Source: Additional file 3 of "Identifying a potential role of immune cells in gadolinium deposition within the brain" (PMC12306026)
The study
The authors ask whether human immune cells take up gadolinium-based MRI contrast agents and how they then behave at a blood-brain barrier model. The barrier is a layer of brain microvascular endothelial-like cells made from human induced pluripotent stem cells, stimulated for 16 h with TNFα and IFNγ to mimic inflammation.

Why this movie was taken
It is an example of the flow assay with human CD4+ T cells, which for this assay were activated in culture for 5 days with anti-CD3/anti-CD28. The caption does not say whether these cells had contrast agent. Phase contrast, 10x objective, no fluorescent label; one image every 10 s. T cells are perfused over the layer at low shear (0.1 dyne/cm²) for about the first 4 min, then at 1.5 dyne/cm² ("Shear phase") to the end. Red arrow: flow direction. Clock: mm:ss. Coloured circles, added by the authors, mark single cells picked as examples of behaviour. No scale bar is visible.

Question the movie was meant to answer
What do CD4+ T cells do on the endothelial layer under flow?

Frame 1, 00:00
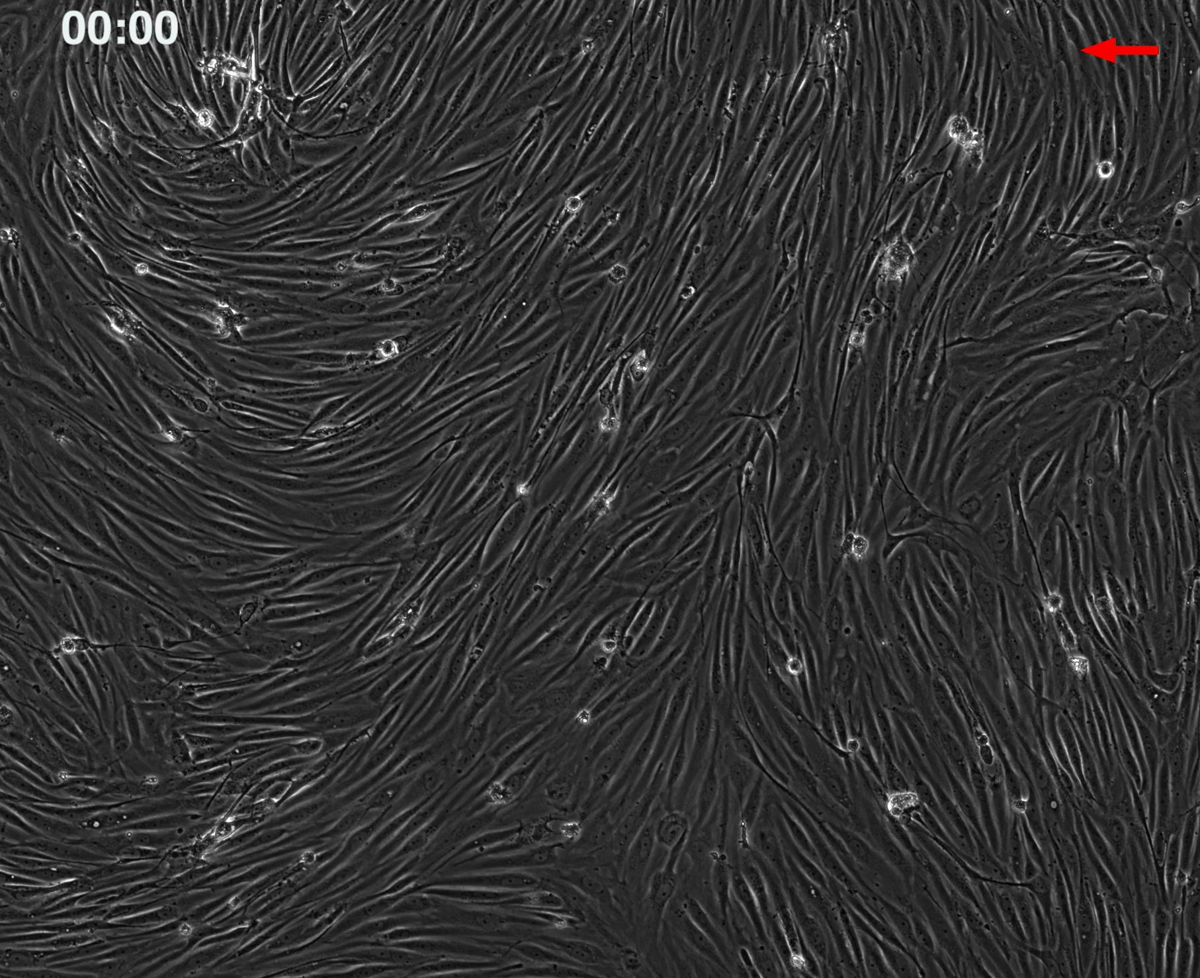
The floor of this flow chamber is a confluent layer of human brain microvascular endothelial-like cells, a model of the vessel wall that T cells must cross to enter the brain. The cells are long and spindle-shaped and pack side by side in swirling domains that ignore the flow direction, so neighbour contacts, probably formed in static culture, set their orientation rather than shear. Sixteen hours of TNFα and IFNγ should have raised adhesion molecules such as ICAM-1 and VCAM-1, known from other endothelia, although phase contrast cannot show this.

In such layers, activated CD4+ T cells are slowed by selectins or α4-integrin–VCAM-1 contacts, arrest when chemokine signals activate LFA-1 and VLA-4, then polarize, crawl and sometimes cross. Low shear lets cells settle and bind; the later 15-fold rise tests which bonds hold, and whether attached cells crawl or cross.

At time zero the layer is nearly free of T cells. A few smooth, round, phase-bright cells, such as the isolated one on the upstream side, could be first arrivals. Most of the granular, clustered bright bodies are more likely rounded or dying endothelial cells, and thin dark branched cells lie among the spindles. Only movement will separate these from T cells.

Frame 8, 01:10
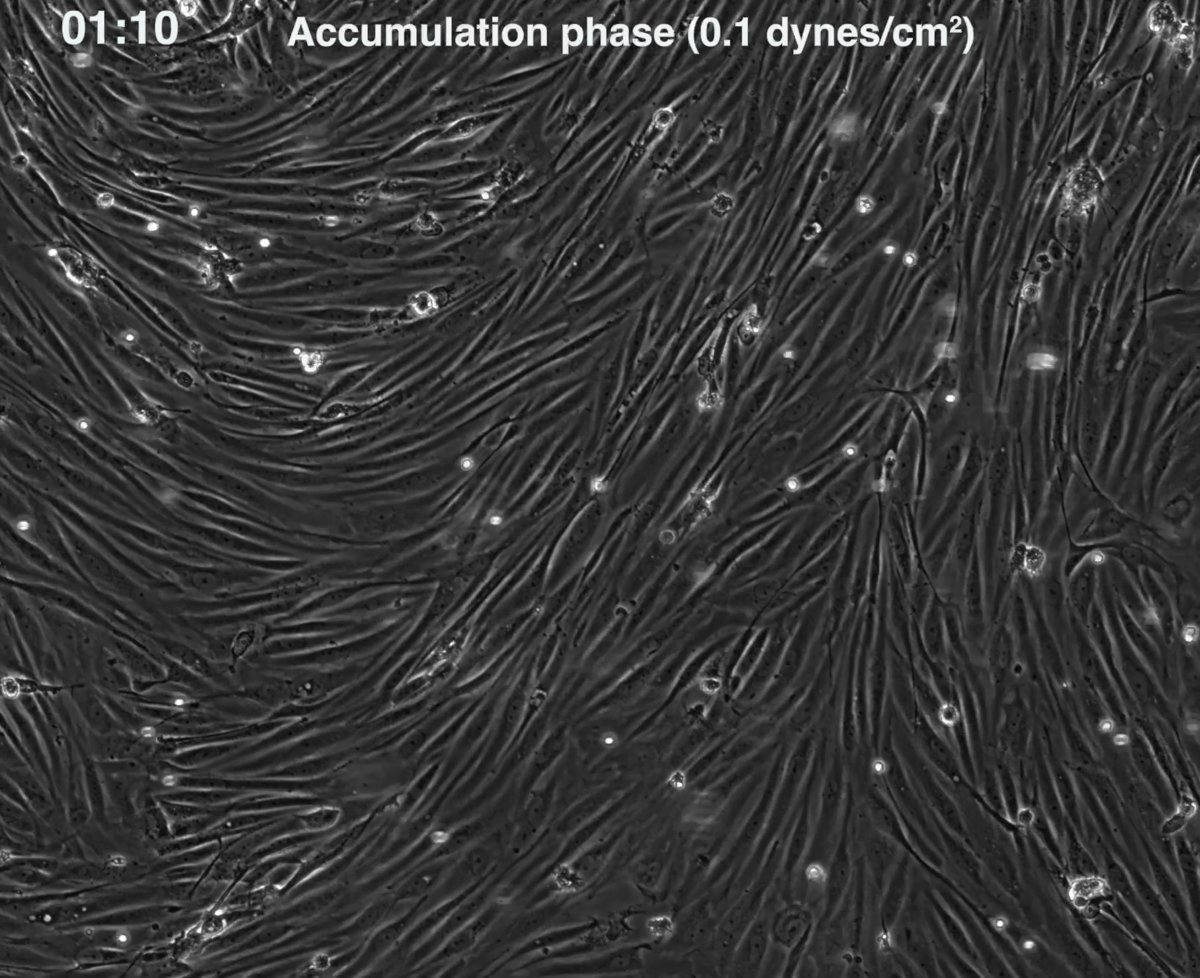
The T cells have now reached the endothelial layer, and dozens are coming down onto it. For most of the interval only the resident layer was visible. At about 01:00 cells first appeared in numbers as streaks drawn out along the flow, still travelling during the exposure. By 01:10 many are compact, bright and sharp, so they are close to the layer and moving slowly, while blurred, ghost-like cells are still passing above it or moving faster.

At 0.1 dyne/cm² drag is weak, so gravity probably brings cells to the wall and gives α4-integrins or selectin ligands time to bind. Slowing is not yet proof of adhesion: the cells are round and unpolarized, and I cannot clearly follow one in place across 10 s.

The isolated round upstream cell I suggested as an early arrival kept its place among its neighbours before the T cells came, so it was probably already attached. The view enlarges gradually, so the apparent shift of the endothelium is not migration.

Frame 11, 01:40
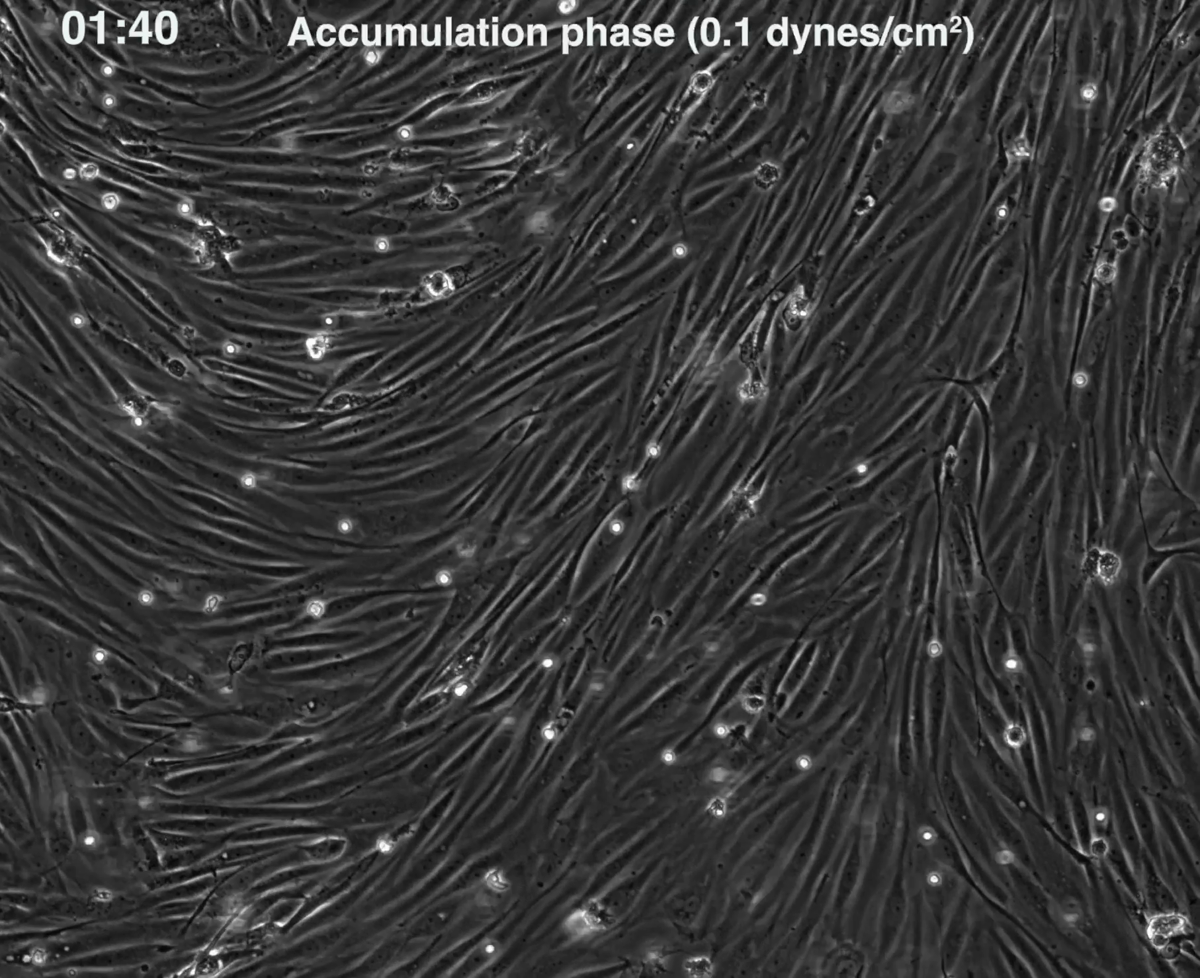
T cells keep streaming in along the endothelial wall, but most are not yet captured. Compact cells are sparser at 01:20, then plentiful at 01:30 and 01:40. Once the gradual enlargement is allowed for, however, almost every one occupies a new place relative to the spindle cells beneath it. The population near the layer is therefore being replaced faster than the 10 s sampling, and sharpness at 01:10 showed closeness to the wall, not the slowing or capture I suggested.

A free cell skimming the wall at this shear should travel tens of µm per second, so these images cannot separate drift from rolling or brief α4-integrin or selectin tethers. One bright body at a junction of spindle ends holds its place throughout, but it was already there at 00:00, so it belongs to the resident layer and is not an arrested T cell.

The arriving cells remain almost all round, with no clear polarization, so crawling has probably not begun. The endothelial layer shows no visible response.

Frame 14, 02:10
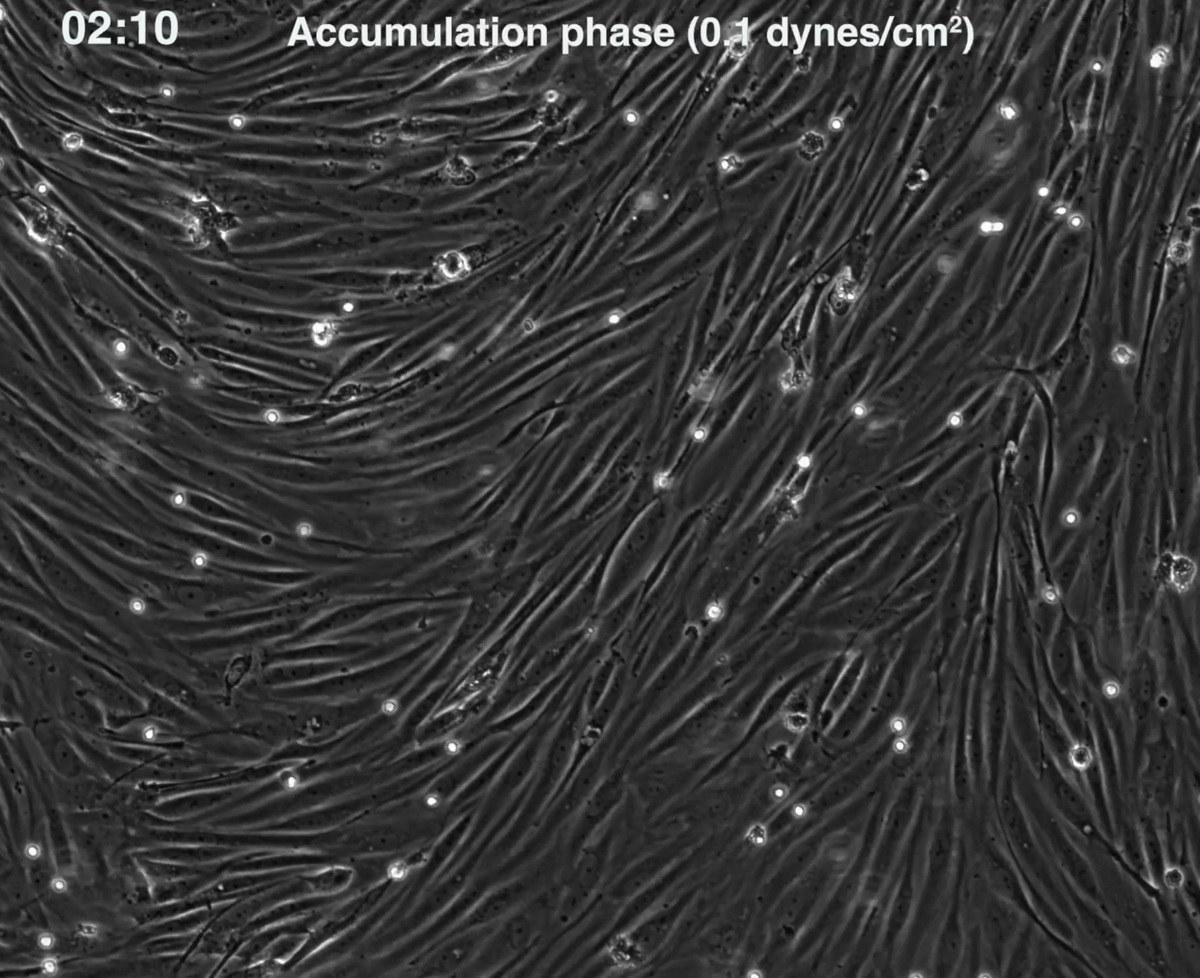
Two T cells now appear to have been captured. One lies over the left-hand spindles, where it has kept its place since 01:40. The other lands between 01:40 and 01:50 just beside a small dark body among the central spindle cells, a body that was there before any T cells came, and keeps the same position at 02:00 and 02:10. A freely skimming cell would have travelled hundreds of micrometres in those 20 s, so both are probably held by α4-integrin–VCAM-1 or LFA-1–ICAM-1 bonds, though phase contrast cannot say which.

Capture remains rare. Almost all other T cells occupy new places in each image and their number near the wall does not clearly build up, so most contacts end within 10 s or never form.

Both held cells stay bright, without visibly flattening, polarizing or crawling. In other systems, polarization follows arrest by minutes. The endothelial layer keeps its arrangement, with no visible gaps opening.

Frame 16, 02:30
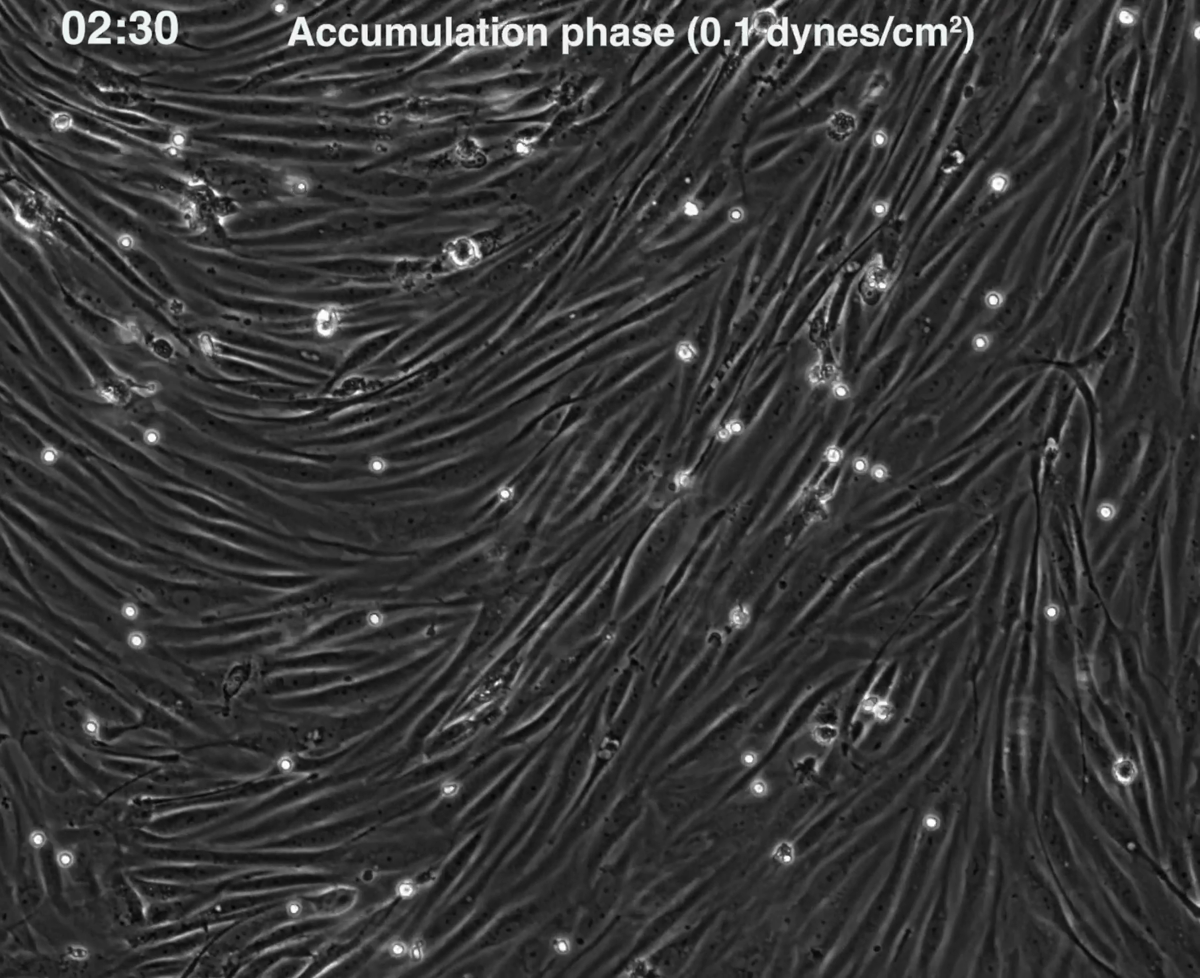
T cell capture is picking up at 0.1 dyne/cm²: several cells now keep their places against the endothelium long enough to count as arrested. Among the central spindles, near the bright body at the spindle-end junction, one T cell holds from 02:10 to 02:30. A second settles against it by 02:20 and stays. Just upstream or downstream contacts of this kind may reflect a locally adhesive endothelial cell, or an arrested cell helping to catch the next, and two events cannot distinguish these. Another cell nearby, and one beside a granular resident body, also hold from 02:20 to 02:30. Ten to twenty seconds fits firm integrin bonds, but could still end in release.

The cell captured earlier beside the small dark body remains there and looks duller and less compact, perhaps beginning to flatten; a slight focus change could do the same. Most other T cells are still replaced between images, and none clearly crawls. The endothelial layer shows no visible gaps.

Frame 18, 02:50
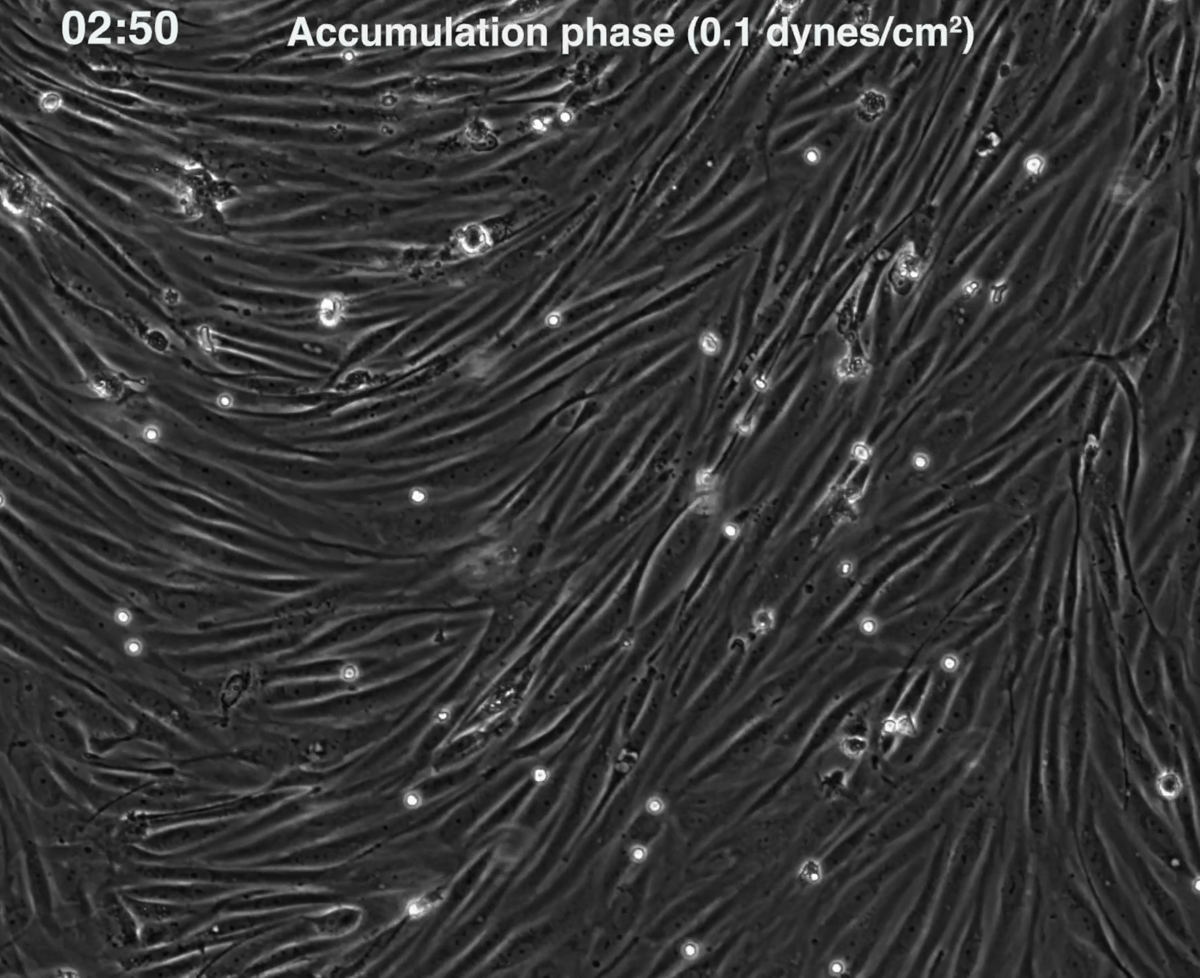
T cell capture is reversible for some cells, yet the endothelium is slowly collecting others. By 02:40 the second cell of the central pair has gone, as has a cell touching a granular resident body. These contacts were probably short α4-integrin–VCAM-1 tethers that broke before chemokine signals could strengthen the integrins, though a colliding cell could also have dislodged one.

Other contacts last. Six T cells that I could follow have now kept their places for at least 20 s, against two at 02:10. They include the remaining cell of the pair, one at the tip of a granular cluster, and the still-round cell over the left-hand spindles, in place since 01:40. The cell beside the small dark body has now held for about a minute and is duller and more irregular. Because this persists, early flattening is more likely than focus drift, but it has not visibly crawled.

Most other T cells are still replaced between images, and fewer lie near the wall at 02:50, so the held cells are a small but growing minority. The endothelium shows no gaps.

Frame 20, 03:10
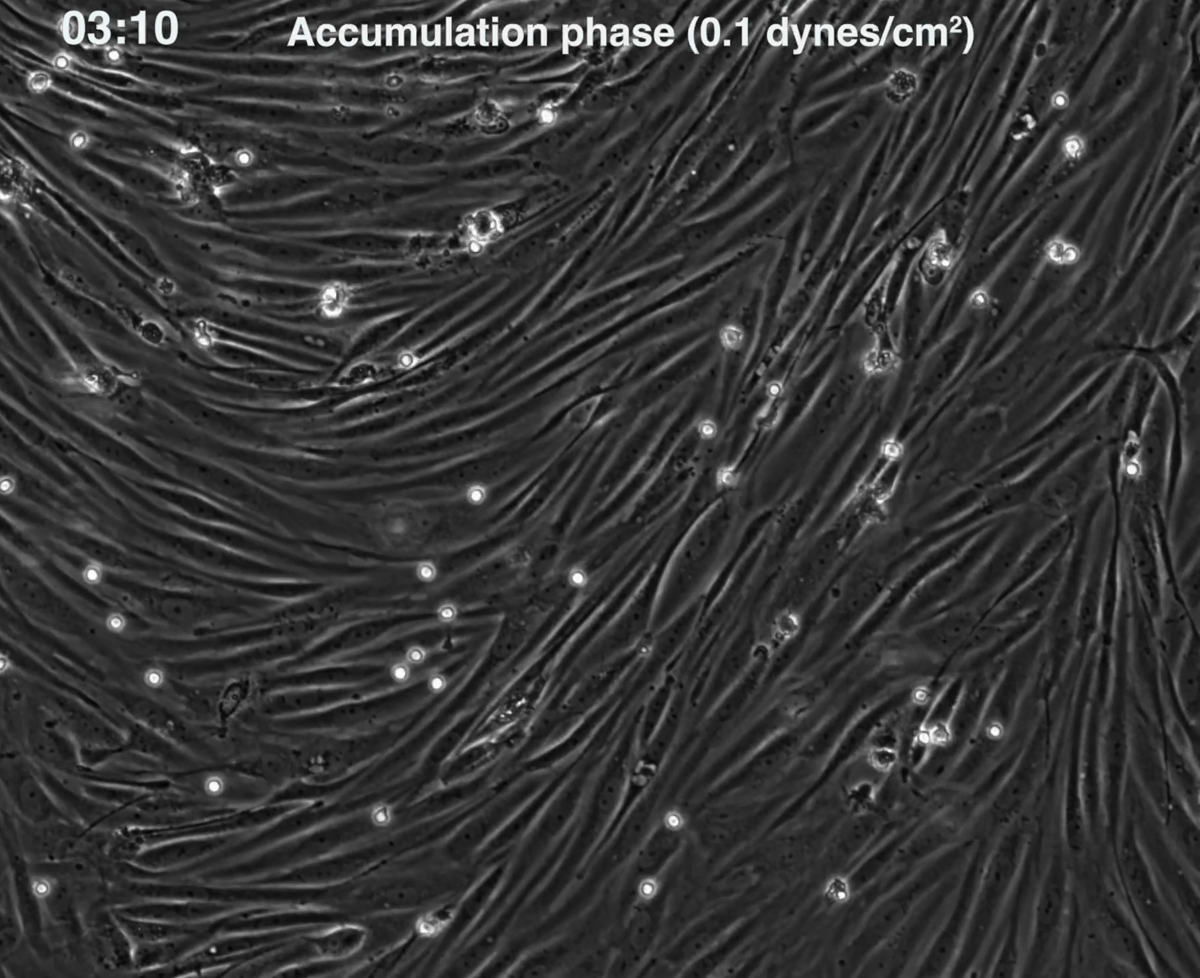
T cells are still sampling the endothelium faster than it captures them, but a small held population is persisting. Besides the long-held cell beside the small dark body, the one at the tip of the granular cluster and a still-round cell over the left-hand spindles also keep their places. Another T cell, among the lower central spindles, stays put from 02:50 to 03:10.

Other contacts fail. A T cell sits against the bright body at the spindle-end junction at 03:00 and is gone by 03:10, more like a brief tether than arrest.

A small clump of touching cells appears at 03:00 toward the right and holds to 03:10. Anti-CD3/anti-CD28-activated T cells often stick together through LFA-1 and ICAM-1, so it may have arrived as an aggregate or formed on the layer.

The cell beside the dark body, held for over 80 s, remains dull and irregular but has not clearly crawled. The endothelium shows no gaps.

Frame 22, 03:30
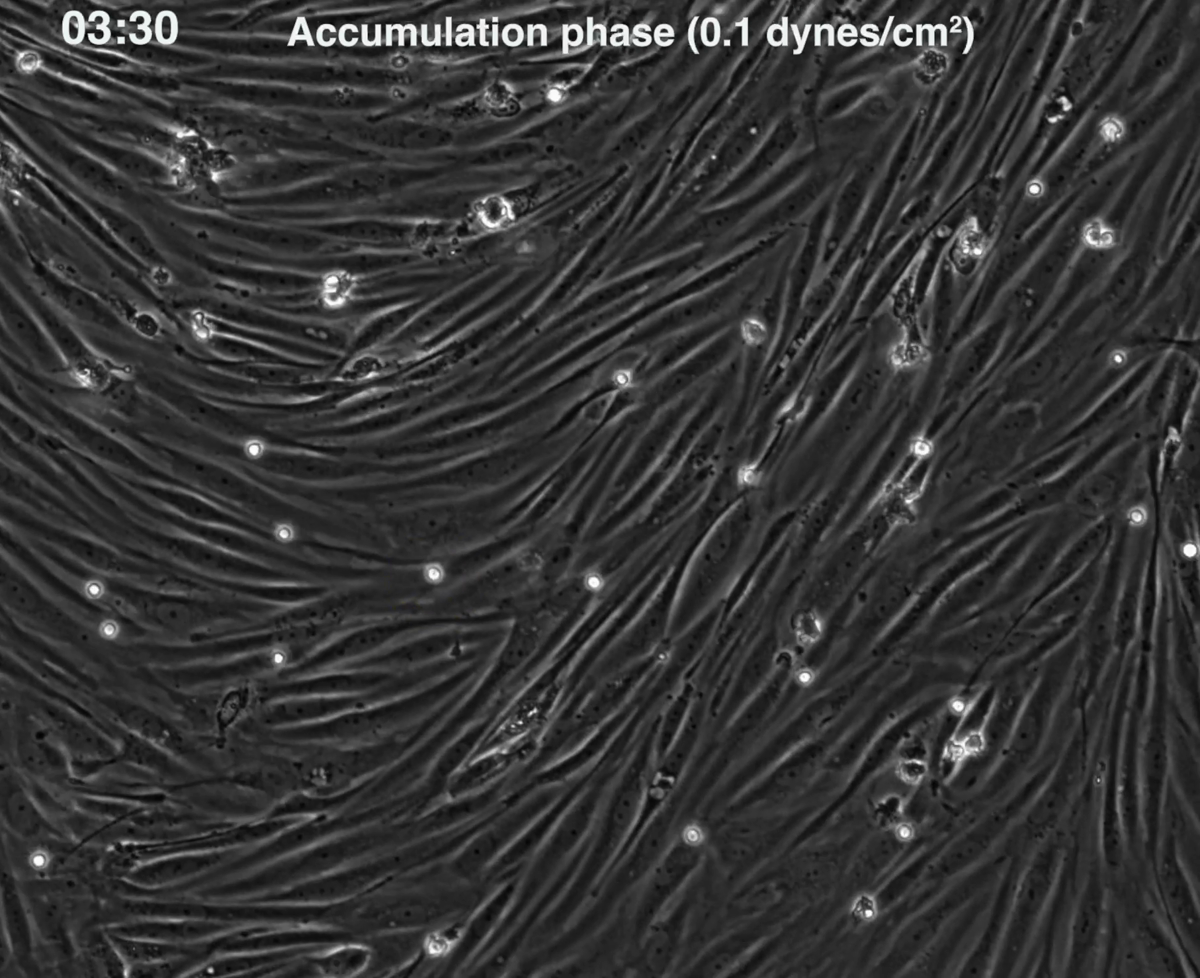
The T cell population at the wall is shifting slightly toward cells that stay. Besides the earlier held cell over the left-hand spindles and the one among the lower central spindles, two more over the central spindles keep their places from 03:10 to 03:30. Meanwhile most other bright round cells have been replaced or have left, and fewer lie near the layer at 03:30. The remaining cells are thus richer in bound ones, though delivery may also be falling.

Binding still fails: a dull round cell over the lower spindles holds at 03:20 but is gone by 03:30.

Some held cells are probably starting to spread, as LFA-1–ICAM-1 adhesion and actin remodelling would produce. The irregular cell beside the small dark body remains, and a dull cell among the central-right spindles changes from nearly round to more teardrop-shaped. A touching pair farther right also becomes less symmetrical. None clearly crawls, so spreading appears to precede migration, and the endothelium shows no gaps.

